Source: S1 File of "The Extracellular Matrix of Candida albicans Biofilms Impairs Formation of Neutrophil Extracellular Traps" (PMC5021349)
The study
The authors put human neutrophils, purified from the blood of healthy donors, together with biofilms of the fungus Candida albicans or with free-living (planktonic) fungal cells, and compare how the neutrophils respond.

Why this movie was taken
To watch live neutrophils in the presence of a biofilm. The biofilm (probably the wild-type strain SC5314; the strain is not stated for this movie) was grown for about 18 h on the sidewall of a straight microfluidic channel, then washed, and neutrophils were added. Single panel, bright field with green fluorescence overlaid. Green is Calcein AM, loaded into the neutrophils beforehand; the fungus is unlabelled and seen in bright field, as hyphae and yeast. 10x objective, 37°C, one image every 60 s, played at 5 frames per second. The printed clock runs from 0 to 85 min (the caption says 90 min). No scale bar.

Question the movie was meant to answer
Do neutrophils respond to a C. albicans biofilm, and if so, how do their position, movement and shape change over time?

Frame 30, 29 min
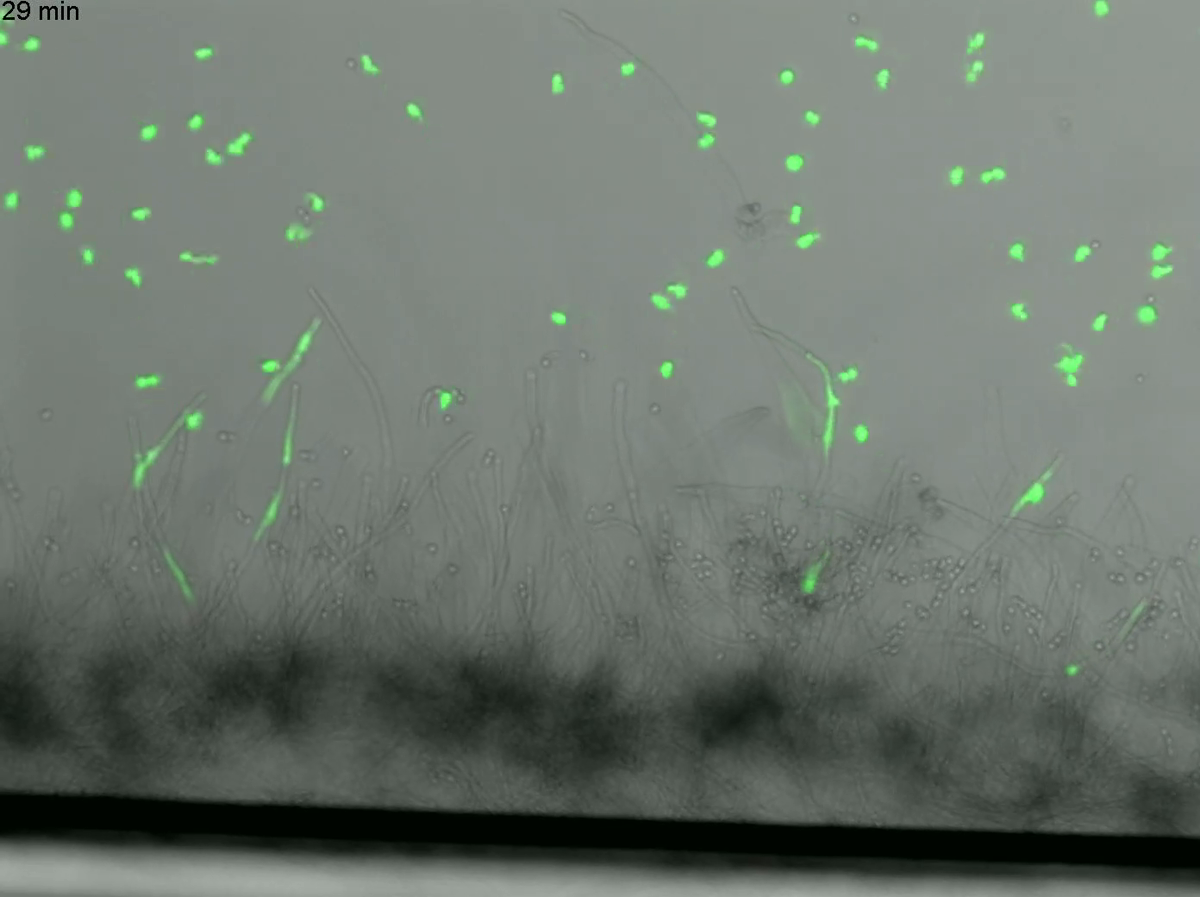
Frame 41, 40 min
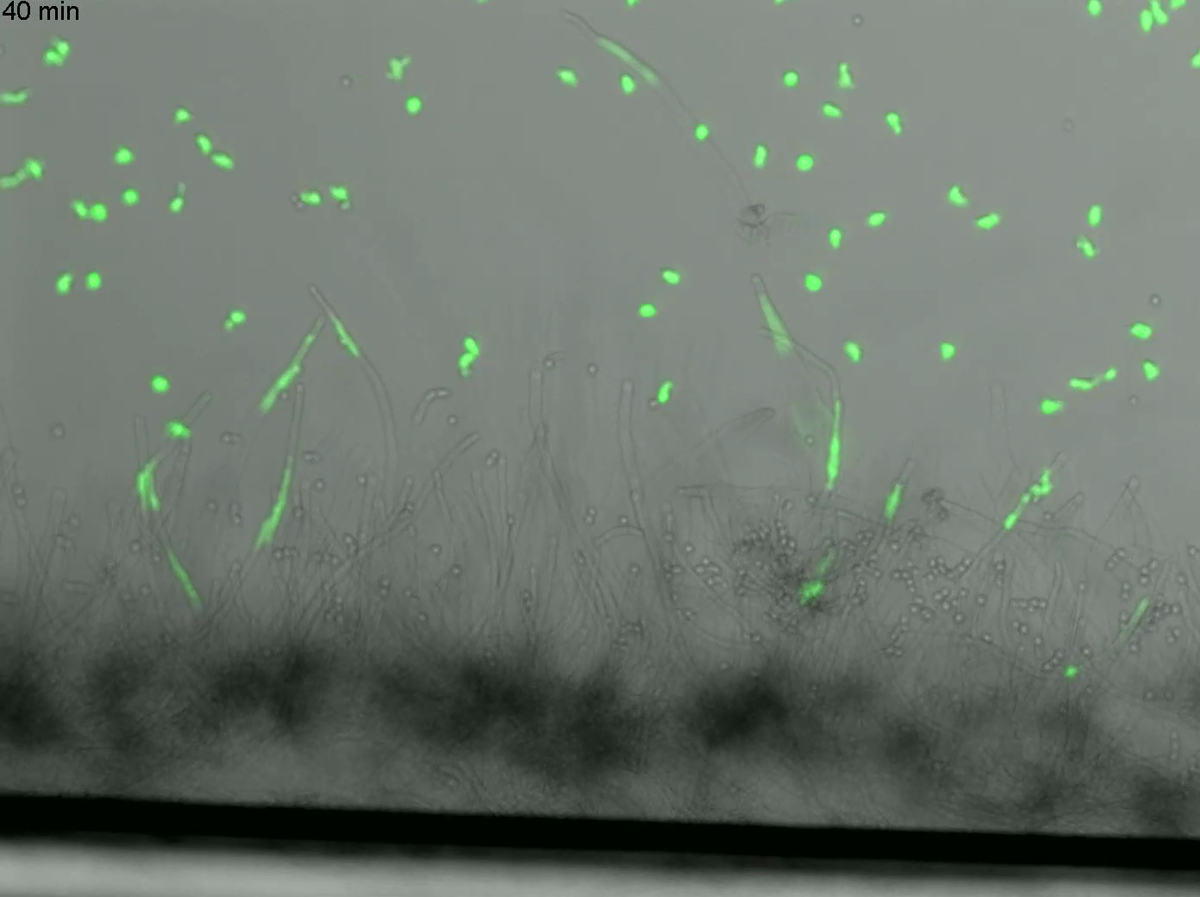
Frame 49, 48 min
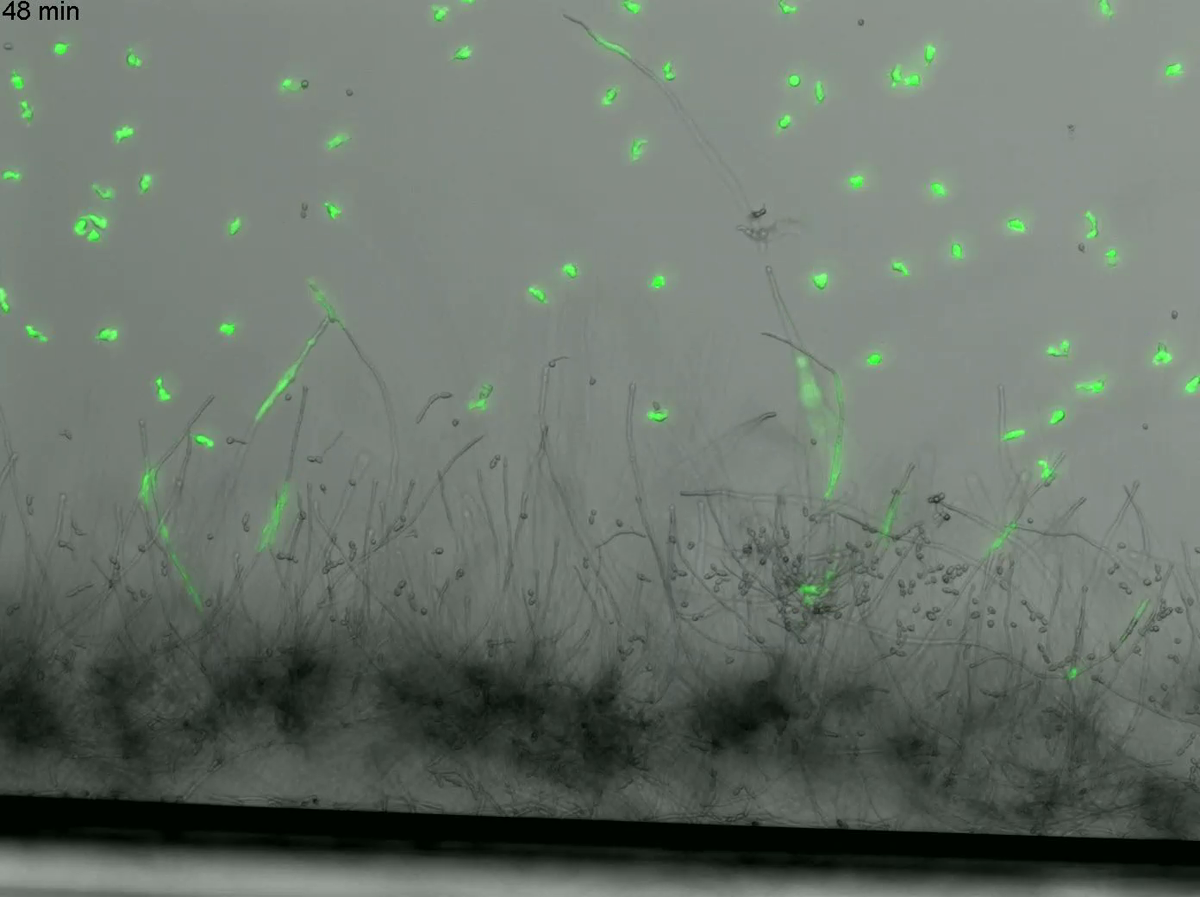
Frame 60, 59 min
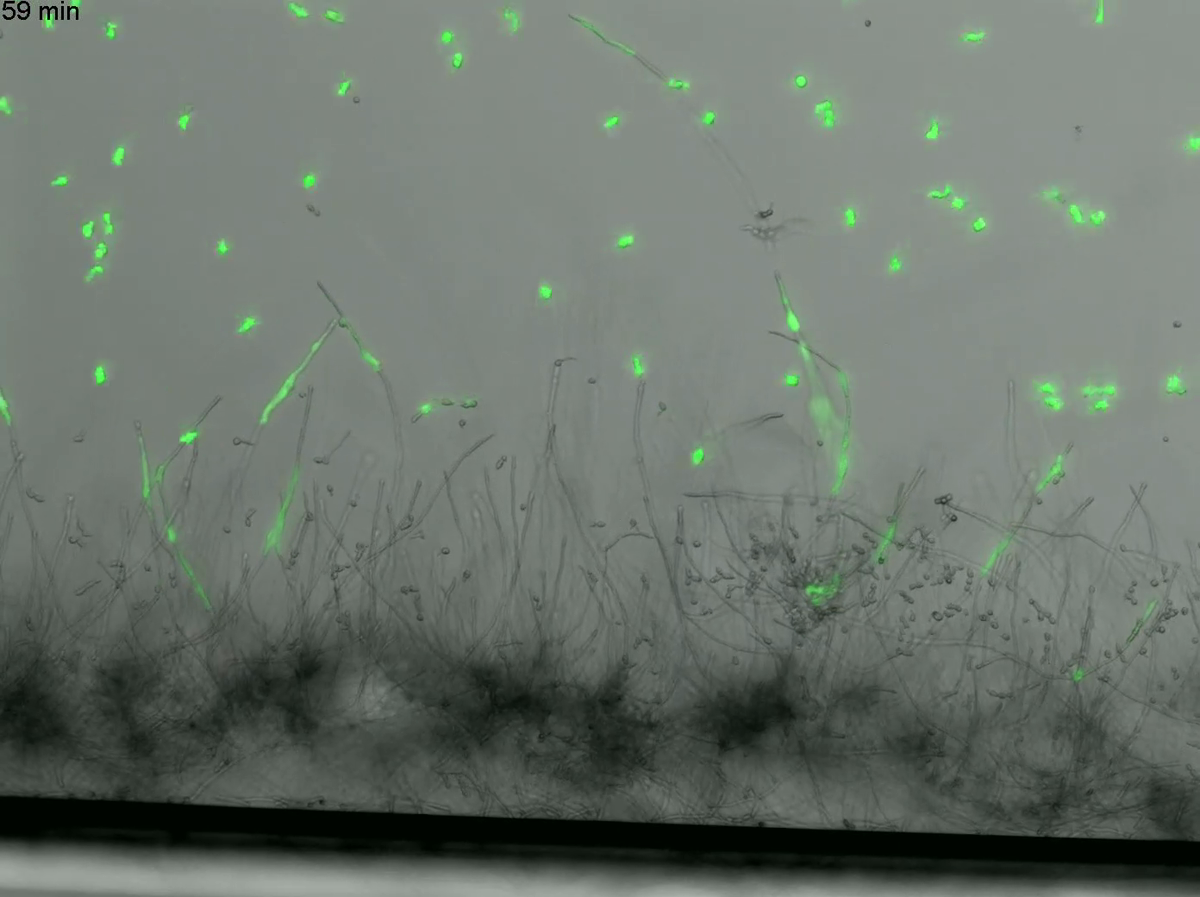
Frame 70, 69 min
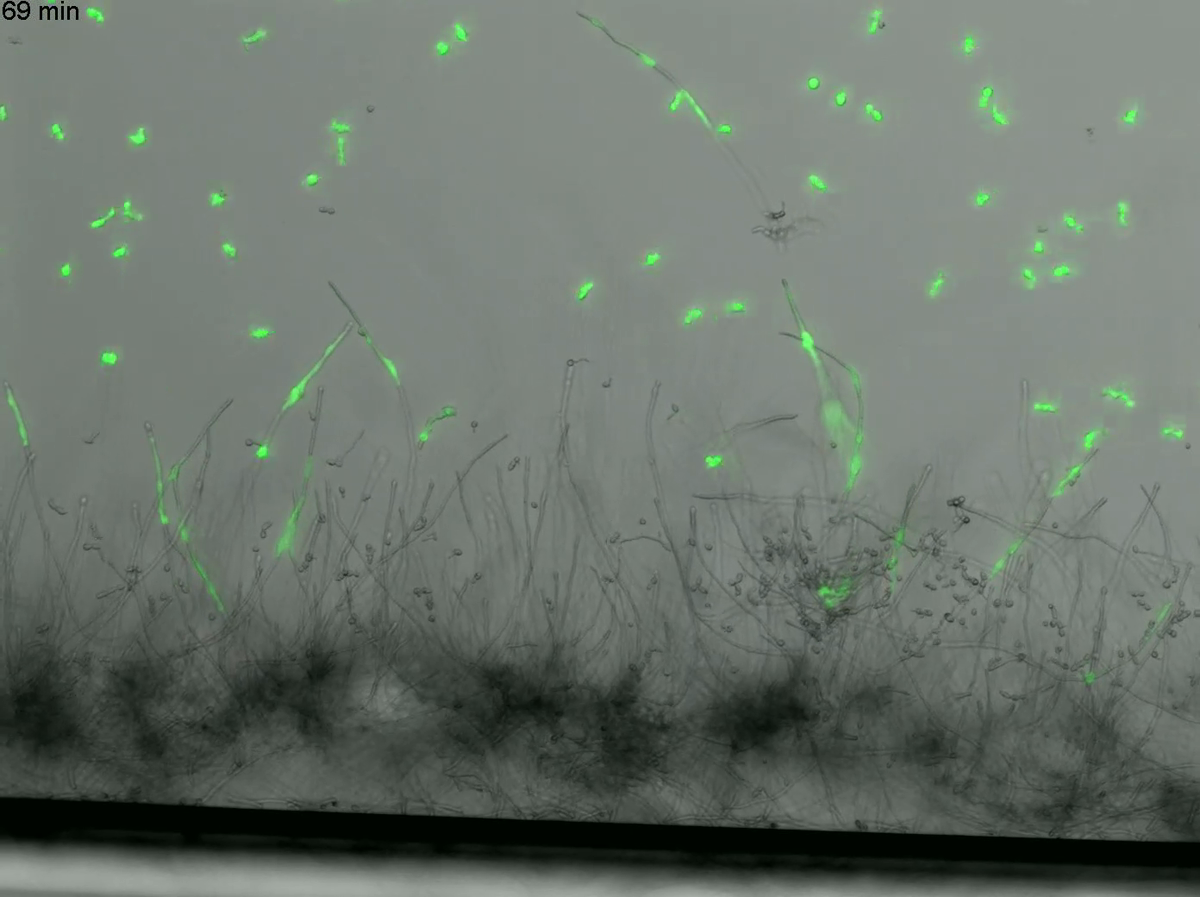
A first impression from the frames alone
One neutrophil carries a yeast pair away, returns, bridges it to a short filament and brings the two pieces end to end. Seen: the cell climbs over the pair at 32-33 min and leaves with it. A two-yeast body lies within its outline at 47 min. From 50 min a thin strand reaches to the filament, and by 61-64 min the pieces lie end to end and keep turning. Inference: a phagocyte already loaded with one target can grip and haul a second, acting as a cross-linker of loose fungus. This could help it gather targets, or could assemble a larger object it cannot enclose. Full engulfment is not proven.

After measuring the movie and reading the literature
A neutrophil reunites two loose fungal pieces
In one event, a single human neutrophil apparently picks up a pair of yeast cells beside a short fungal filament, carries it off, returns, and grips the filament while a thin stretched strand runs back to the pair, after which the gap closes and the two pieces touch, much as they lay at the start.

What cannot be tested here comes first: the movie has no depth, no fungal label and one frame a minute, so full ingestion, what pulls the pair, and any function are open. The account rests on one event and one cell.

At the edge of the biofilm lie a short curved filament and a pair of yeasts. At the start they are nearly end to end, one object in frame 1 and about a yeast width apart in frames 7-16. The filament swings loosely before any neutrophil arrives.

A green cell reaches them at 26-27 min, pushes between the two, deflects the filament, and covers the pair. When it moves off at 34-35 min the pair's site is empty and the cell trails a dim second lobe. It wanders about three cell lengths, touches another neutrophil and returns, while the filament stays where it was. The yeasts are hidden during this trip. After the focus change at 47 min two yeasts lie within the cell's rear outline. The body then moves to the filament with the pair behind on a calcein-positive strand, clearly above background at 50-55 min and weaker at 56 min. The gap closes from 22 px to contact in about 11 min, against the field's drift. The pieces remain together to the end, beside a fringe hypha.

The first reader's description stands; its meaning is narrower. The pieces were neighbours to begin with, so the outcome largely restores their layout. A stiff prior link is unlikely because the filament did not follow, but a slack thread is possible. Joining needs no special faculty: a polarised cell grips in front and its rear retracts with the cargo (inference).

Evidence from elsewhere is mixed. The full sequence was seen in neither of the two other movies. In the planktonic movie one yeast-filled neutrophil compacts a chain and spans further yeasts. In the late biofilm movie a filament is held without joining, and in the main movie a loose yeast is approached and left. I did not count how often loaded cells join pieces.

The paper describes adhesion and filopodia over several hyphae, and Fig 2A contains the start and result of this event without comment. The nearest paper opened shows macrophages folding hyphae; another shows laden neutrophils passing spores through tethers. What is left as new is a single example of a neutrophil bringing one loose fungal piece back to another.

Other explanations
1) Pieces already linked (chain or matrix thread). For: one object at frames 1 and 4, gap only 5-6 px after. Against: pair's site empties and the filament centroid stays within about 3 px at 36-47. A stiff link is unlikely, a slack invisible thread is not excluded. About 8%.
2) Identity error: pair dropped, or another cell or pair returned. For: unseen for 12 min, cells touch at 41-43. Against: shapes separate after 43 and the lobed cell returns; no abandoned pair noticed in the crops. About 10%.
3) Drift or focus effect. Against: closure is relative to a local reference, opposite to drift, and wholly after the refocus at 48. Under 3%.
4) Two neutrophils, one on each piece. For: two bright lobes by 63-66. Against: one cell seen entering, strand at 51-57, pair green from 48. About 5%.
5) Strand is extracellular DNA. Against: calcein-positive, cell stays bright and active; no DNA stain was used, so not tested. Unlikely.

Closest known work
Nearest opened paper: PMC8053999 (keyword passages): macrophages fold Candida hyphae by actomyosin force. Same: a phagocyte mechanically moves filament. Differs: macrophage, one hypha, no joining of two pieces.
PMC6746390 (keyword passages): laden neutrophils pass conidia to macrophages through drawn-out tethers. Same: loaded neutrophil, stretched tether. Differs: transfer to a leukocyte, not to a second fungal piece.
PMC3809565 (keyword passages): live video of neutrophil uptake of Candida. PMC12256248 (keyword passages): swarming on hyphae. PMC7184738 (opened, keywords gave no match): swarming on Candida clusters.
PMC3430864: search abstract only; partial engulfment of hyphae and expulsion by macrophages.
Left as new: one recorded example of a neutrophil carrying one loose fungal piece back to another and closing the gap. The searches found no such report, but they cover titles and abstracts of open papers only.

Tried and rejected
Automatic segmentation merged pair and filament in defocused frames 22-26 and under green, and returned nothing at frame 70; gaps were read only where both were clear. Looked for a second event near loose yeasts in the upper left of the main movie: cells come close to a single yeast (frames 60-68) without taking it; this counts against a general tendency to gather. S3 filaments: held, not joined. In S2 a clump jumps toward a yeast pair within one interval (55-56); not counted as a haul. An earlier wording that strand green was two to three times background throughout was too strong: 16 against 9 at frame 57. An earlier 'stationary' reference yeast in fact moves with the field drift.

